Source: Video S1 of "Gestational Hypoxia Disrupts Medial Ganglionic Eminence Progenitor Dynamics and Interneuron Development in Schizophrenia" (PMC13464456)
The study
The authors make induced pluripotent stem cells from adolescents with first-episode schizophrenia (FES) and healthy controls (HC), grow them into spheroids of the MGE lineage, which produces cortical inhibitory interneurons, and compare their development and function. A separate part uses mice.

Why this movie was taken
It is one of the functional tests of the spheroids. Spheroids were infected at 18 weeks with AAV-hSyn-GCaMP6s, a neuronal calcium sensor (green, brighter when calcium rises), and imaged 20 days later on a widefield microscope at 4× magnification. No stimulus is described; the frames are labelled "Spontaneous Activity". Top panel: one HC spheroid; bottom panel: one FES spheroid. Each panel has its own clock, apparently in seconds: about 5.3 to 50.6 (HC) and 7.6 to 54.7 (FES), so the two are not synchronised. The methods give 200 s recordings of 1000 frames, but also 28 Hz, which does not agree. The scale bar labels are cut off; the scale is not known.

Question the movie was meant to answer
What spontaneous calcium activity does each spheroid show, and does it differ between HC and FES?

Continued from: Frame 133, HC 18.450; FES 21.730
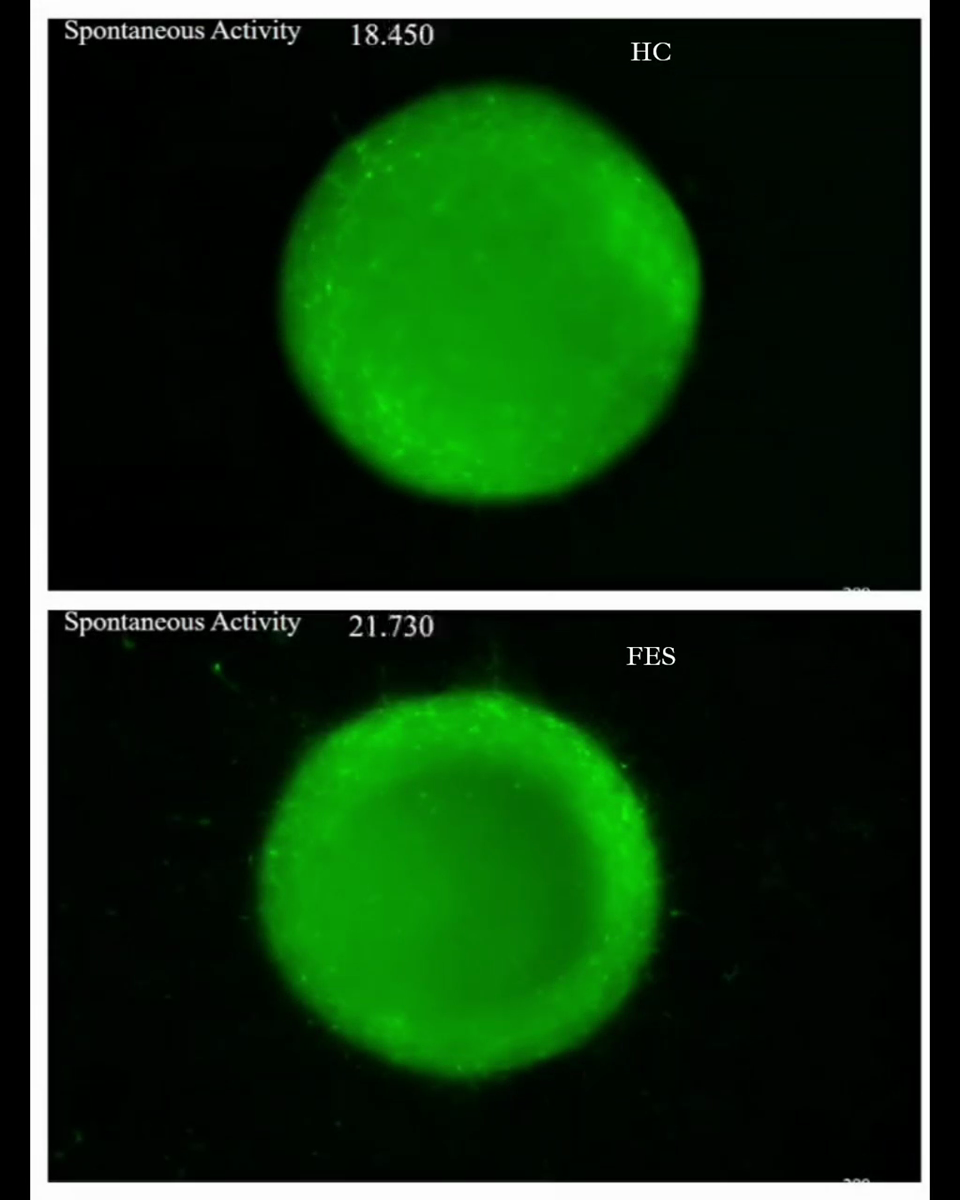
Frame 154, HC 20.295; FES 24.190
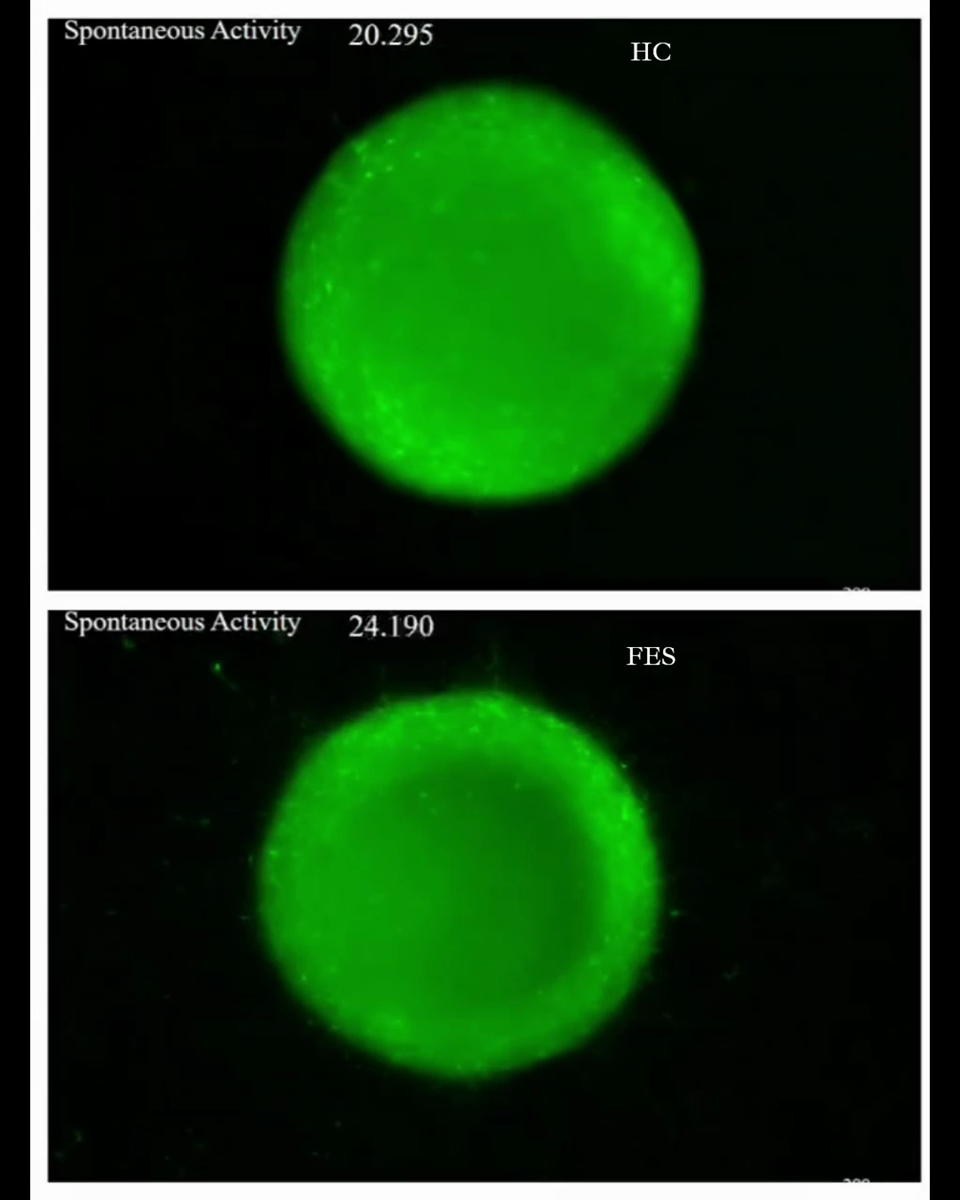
The HC neurons probably fire a fifth shared burst, about when the rhythm predicted. GCaMP6s is lowest near 18.86 on the HC clock, is well up by 19.27, clearly high at 19.475 and holds until about 20.09, with slight easing by 20.295. The whole margin gains about 12-17% and the centre about 5%, the same pattern as before, so the same populations are probably recruited.

Five onsets now average a little over 3 s apart, the latest gap being slightly longer, about 3.5 s. A rhythm that is regular but not clock-like would suit a network that becomes excitable again after a few seconds and then waits briefly for chance firing to ignite it. Loosely timed pacemaker cells remain possible, and the sampling limits how precisely each gap is known.

The FES neurons still show no shared rise after about 16.6 s, roughly five HC cycles. The outlying processes persist without visible flashes, so no synchronous activity is evident there either.

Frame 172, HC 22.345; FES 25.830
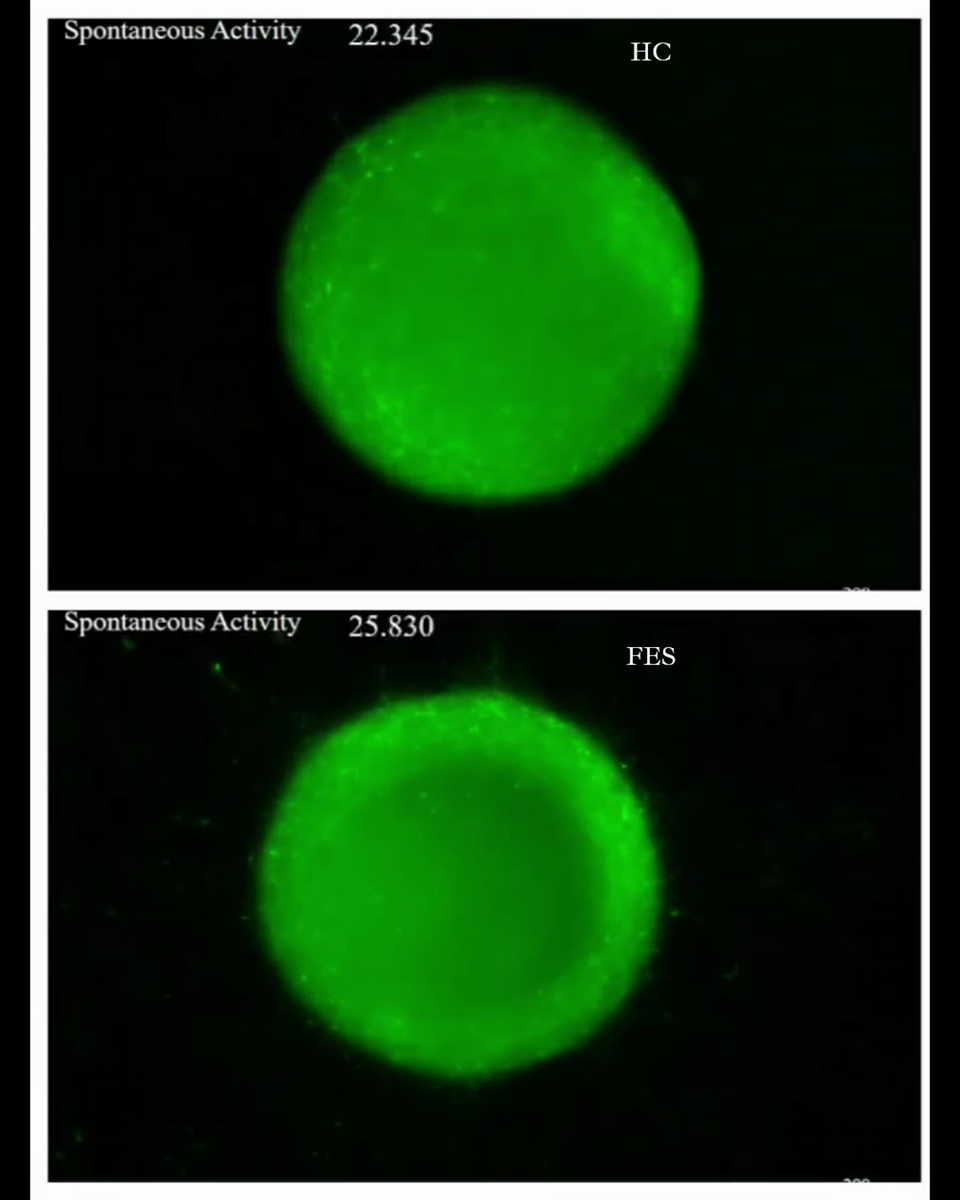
The HC neurons end their fifth shared burst and clear its calcium. GCaMP6s falls from 20.295 on the HC clock, with about two-thirds of the loss by 21.5 and a slower decline after that. The whole margin fades and the centre much less, so the regions that gained most also lose most. Fast then slow decline is what extrusion, reuptake and slow release from the sensor would give as calcium approaches rest. The cell-like points on the upper flank dim with the tissue around them but remain visible.

No sixth burst has begun about 3 s after the last onset, so one is due. By 22.345 the signal is already lower than before any earlier burst and still falling, so those bursts began while calcium was only partly cleared. Arrival at one fixed low calcium level is therefore unlikely to be the trigger, although slower calcium-controlled conductances could still help time the pause.

The FES neurons stay steady, with no shared rise after about 18 s; their clock repeats 25.830, so the final moment adds no new evidence.

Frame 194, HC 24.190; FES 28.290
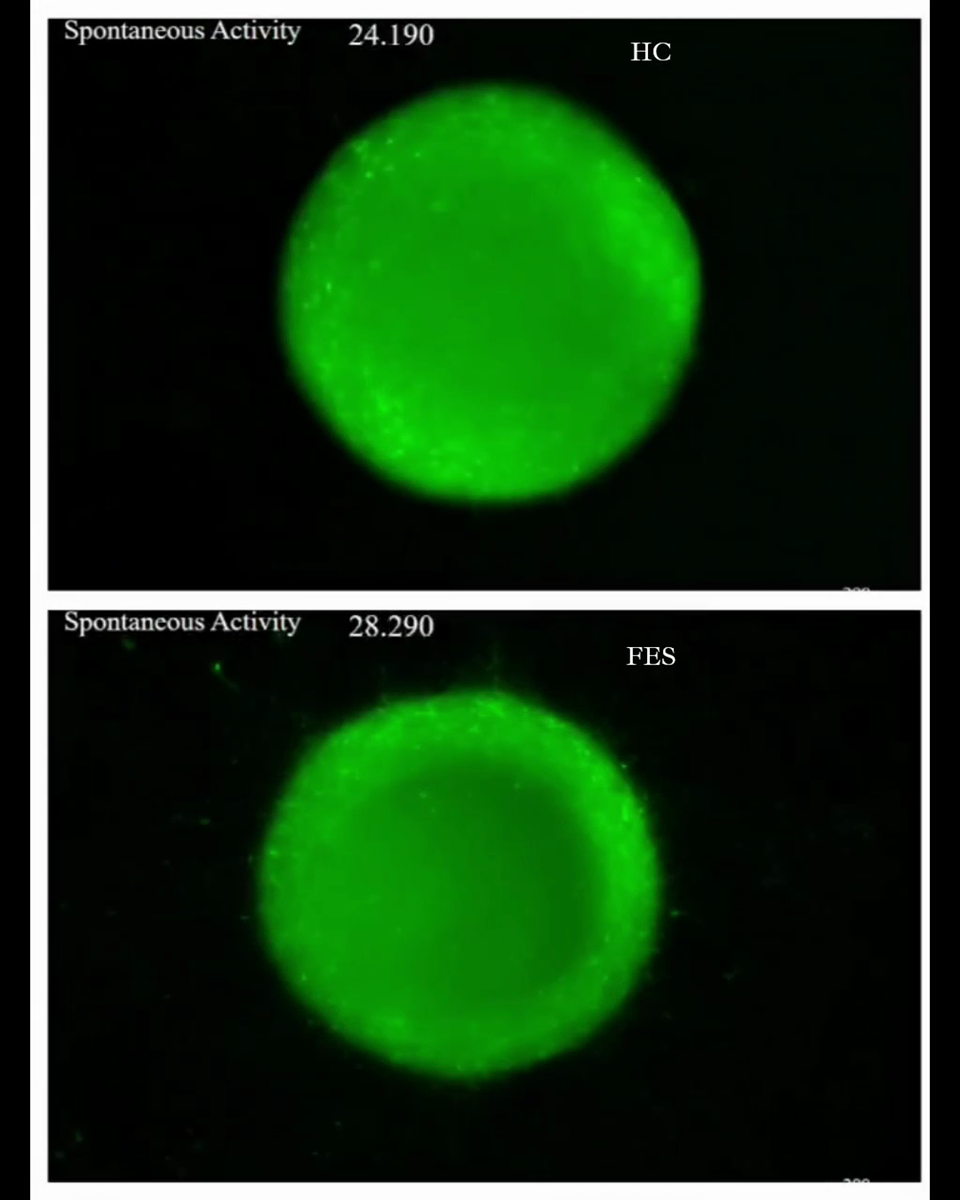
The HC neurons probably fire a sixth shared burst, but about a second later than the earlier rhythm predicted. GCaMP6s sinks slowly to its lowest level so far near 23.165 on the HC clock, is rising by 23.37-23.575 and stays high from 23.78 to 24.19. The whole margin rises within the same few hundred milliseconds, so the same populations are probably recruited together. The rise is the largest yet, roughly 19-27% along the margin, because the longer wait let calcium fall further; the peak itself matches the previous one.

This pause is about 4.2 s, longer than the 3-3.5 s of earlier cycles. A strict pacemaker is therefore less likely. A network that recovers and then waits for enough chance firing to ignite it would vary like this; recovery itself may also be slowing, for example through synaptic depletion.

The FES neurons show no shared rise after about 20.7 s. Their rim drops by less than 1% in a single step that also affects the empty background, which is an imaging change rather than a calcium decline.

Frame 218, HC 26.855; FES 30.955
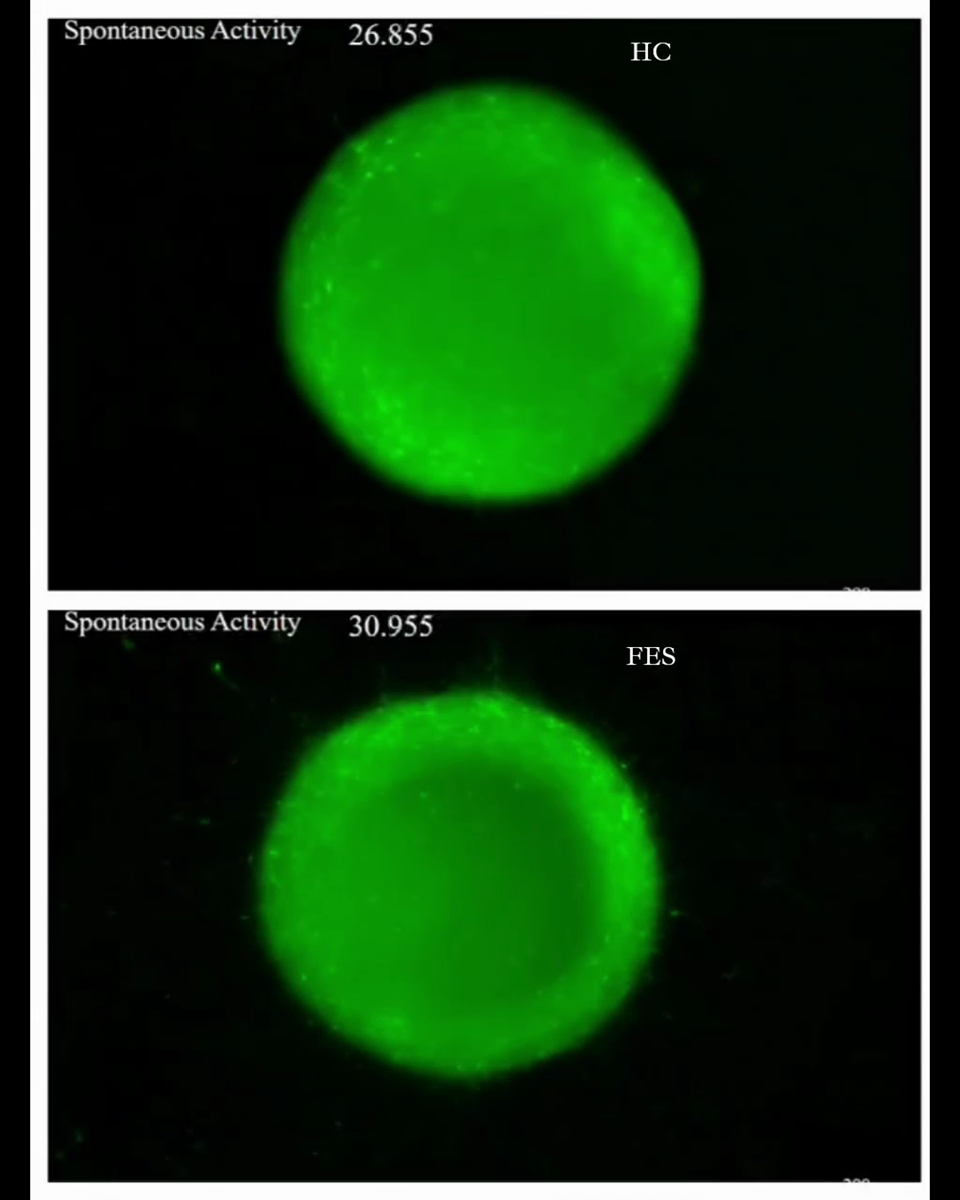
The HC neurons only partly clear the sixth shared calcium rise before they probably fire a seventh burst. GCaMP6s fades to a low near 25.83 on the HC clock, is more than halfway back up by 26.24 and stays high from 26.445 to 26.855. The rise again involves the whole margin, with a smaller gain in the centre, so the same populations are probably recruited. It is small, about 7-11% along the margin, because calcium is still well above its previous low when the burst begins, yet the peak is nearly as high as before.

This gap is about 2.7 s, shorter than the previous one. That weakens my suggestion that recovery was slowing, since progressive synaptic depletion should have kept lengthening the pauses. A long wait followed by a short one fits better with tissue that regains excitability within 2 to 3 s and then fires when enough cells happen to be active together. A noisy pacemaker could still produce it.

The FES neurons show no shared rise after about 23.4 s, a period in which similar tissue at the HC pace would have burst about seven times. Unsynchronised firing remains possible.

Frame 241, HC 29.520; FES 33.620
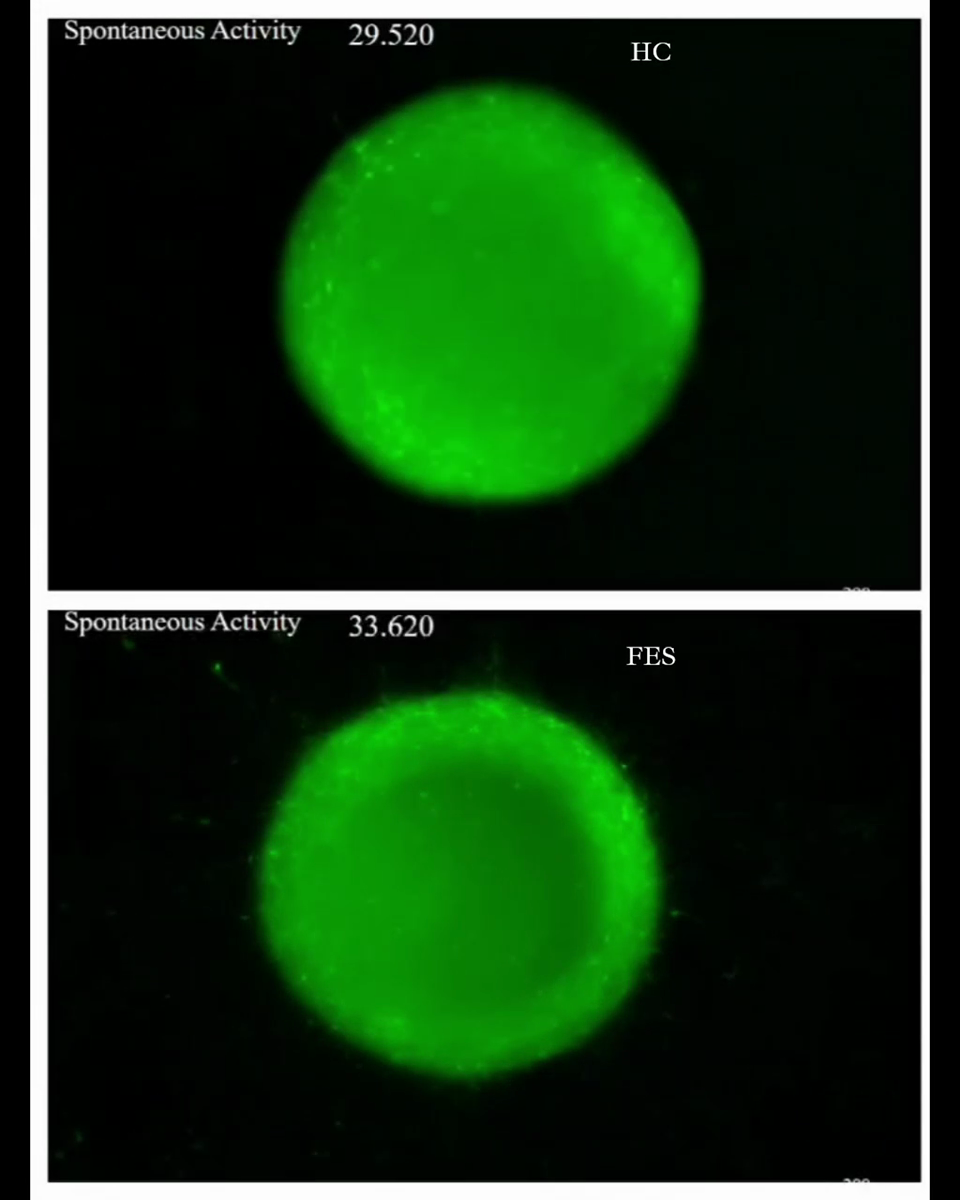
The HC neurons clear their seventh shared calcium rise and then probably fire an eighth burst. GCaMP6s begins falling by about 27.265 on the HC clock, sinks to a low near 28.7-28.9, is up by 29.11 and clearly high at 29.520, again all round the margin with a smaller gain in the centre.

This gap is about 3.0 s, so the long pause before the sixth burst now looks like an exception rather than a drift. Eight onsets average about 3.3 s apart, and none of the gaps is shorter than about 2.7 s. That suggests a refractory period after each burst, perhaps while synapses refill or potassium channels close, followed by a usually brief wait for enough cells to fire together. Two or three seconds would be ample for this, but pacemaker-like cells remain possible.

The FES neurons show no shared rise after about 26 s, and their rim and outlying processes stay steady. Their tissue carries the sensor, so sensor absence alone is an unlikely explanation, though weak or unsynchronised firing could still escape detection.

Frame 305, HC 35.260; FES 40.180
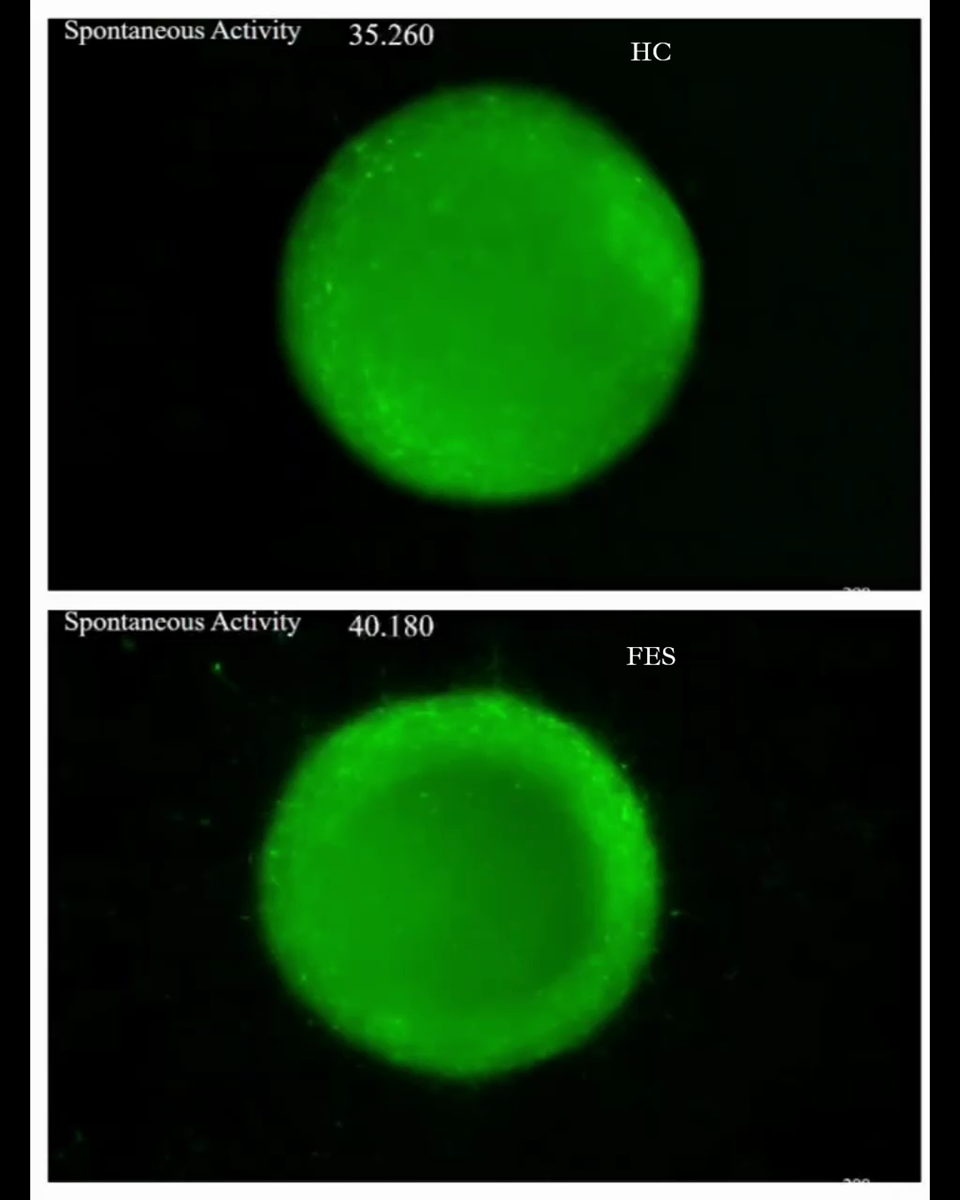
The HC neurons clear their eighth shared calcium rise, probably fire a ninth burst, and clear that as well. GCaMP6s stays high until about 30.1 on the HC clock, sinks to a low at 31.8-32.0, is up by 32.185 and high by 32.8, then holds until about 33.2 and falls to a low by 35.055-35.26. The whole margin gains about 11-16% and the centre about 5%. The gap since the eighth onset is about 3.1 s, close to the average, so the rhythm continues without a break. Each fall takes about 1.5-2 s like earlier ones, so calcium clearance appears unchanged after repeated bursts. Nine bursts of this kind make exhaustion of synapses or calcium pumps unlikely on this timescale.

The FES neurons show no shared rise from 33.62 to 40.18 on their clock, a stretch as long as two HC cycles. Their outlying processes remain in place without flashes. Their quiet record is therefore unbroken, although weak or scattered firing could still be missed.

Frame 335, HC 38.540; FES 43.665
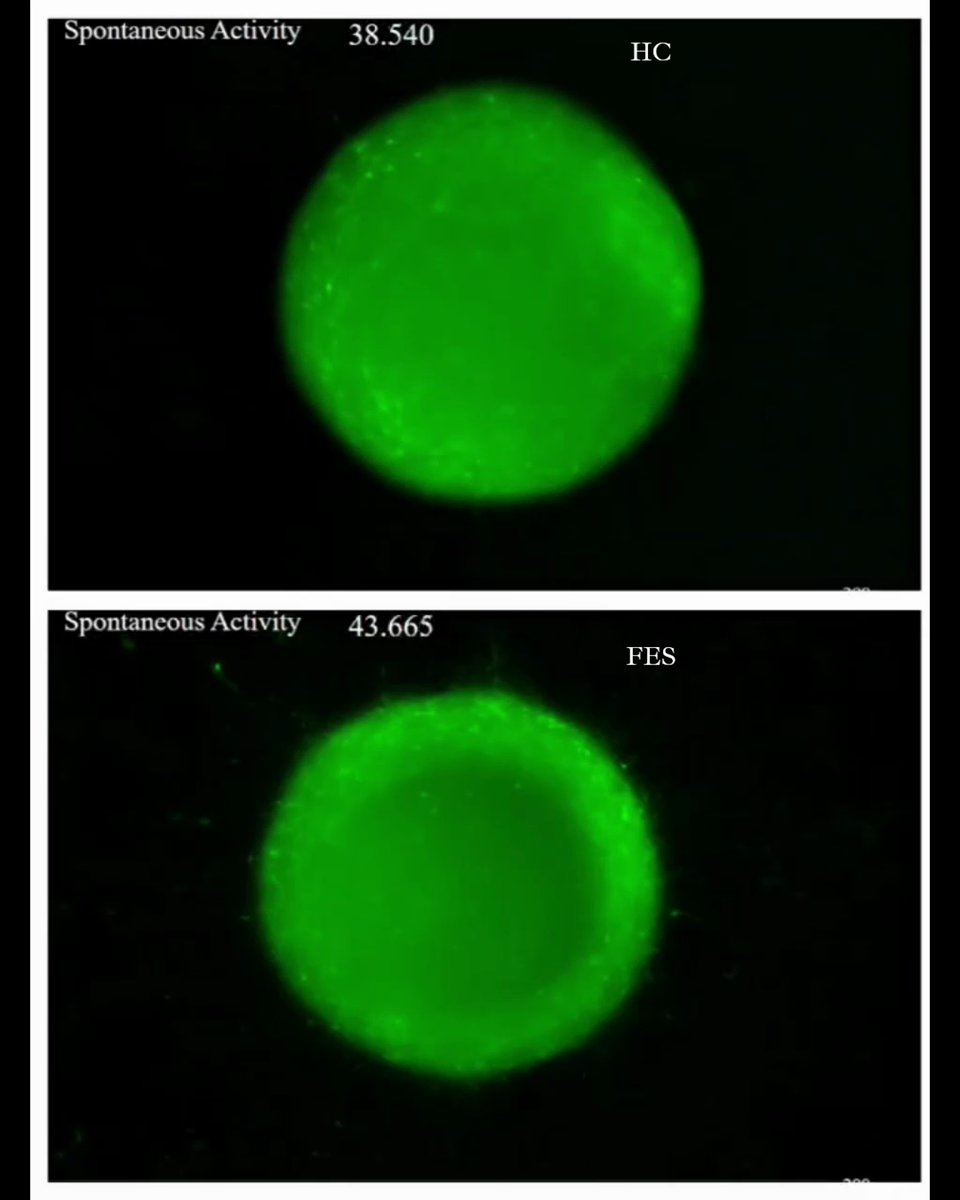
The HC neurons probably fire a tenth shared burst and then clear its calcium. GCaMP6s is low at 35.26 on the HC clock, clearly high by 35.875 and still high at 36.49, then eases by about 36.7 and sinks to a low near 38.3. The whole margin again gains about 13-19% and the centre about 5%, so the same populations are probably recruited even after many cycles, with no obvious loss of response that would suggest exhaustion.

The ninth and tenth onsets lie about 3.2 s apart, again close to the average. A slight upturn at 38.54, just over 3 s after the last onset, may be the first sign of an eleventh burst, which would be on schedule.

The FES neurons show no shared rise from 40.18 to 43.665, another interval about as long as one HC cycle. Their outlying processes remain visible without flashes, so this spheroid still gives no sign of synchronous firing, while weak or scattered activity could go undetected.

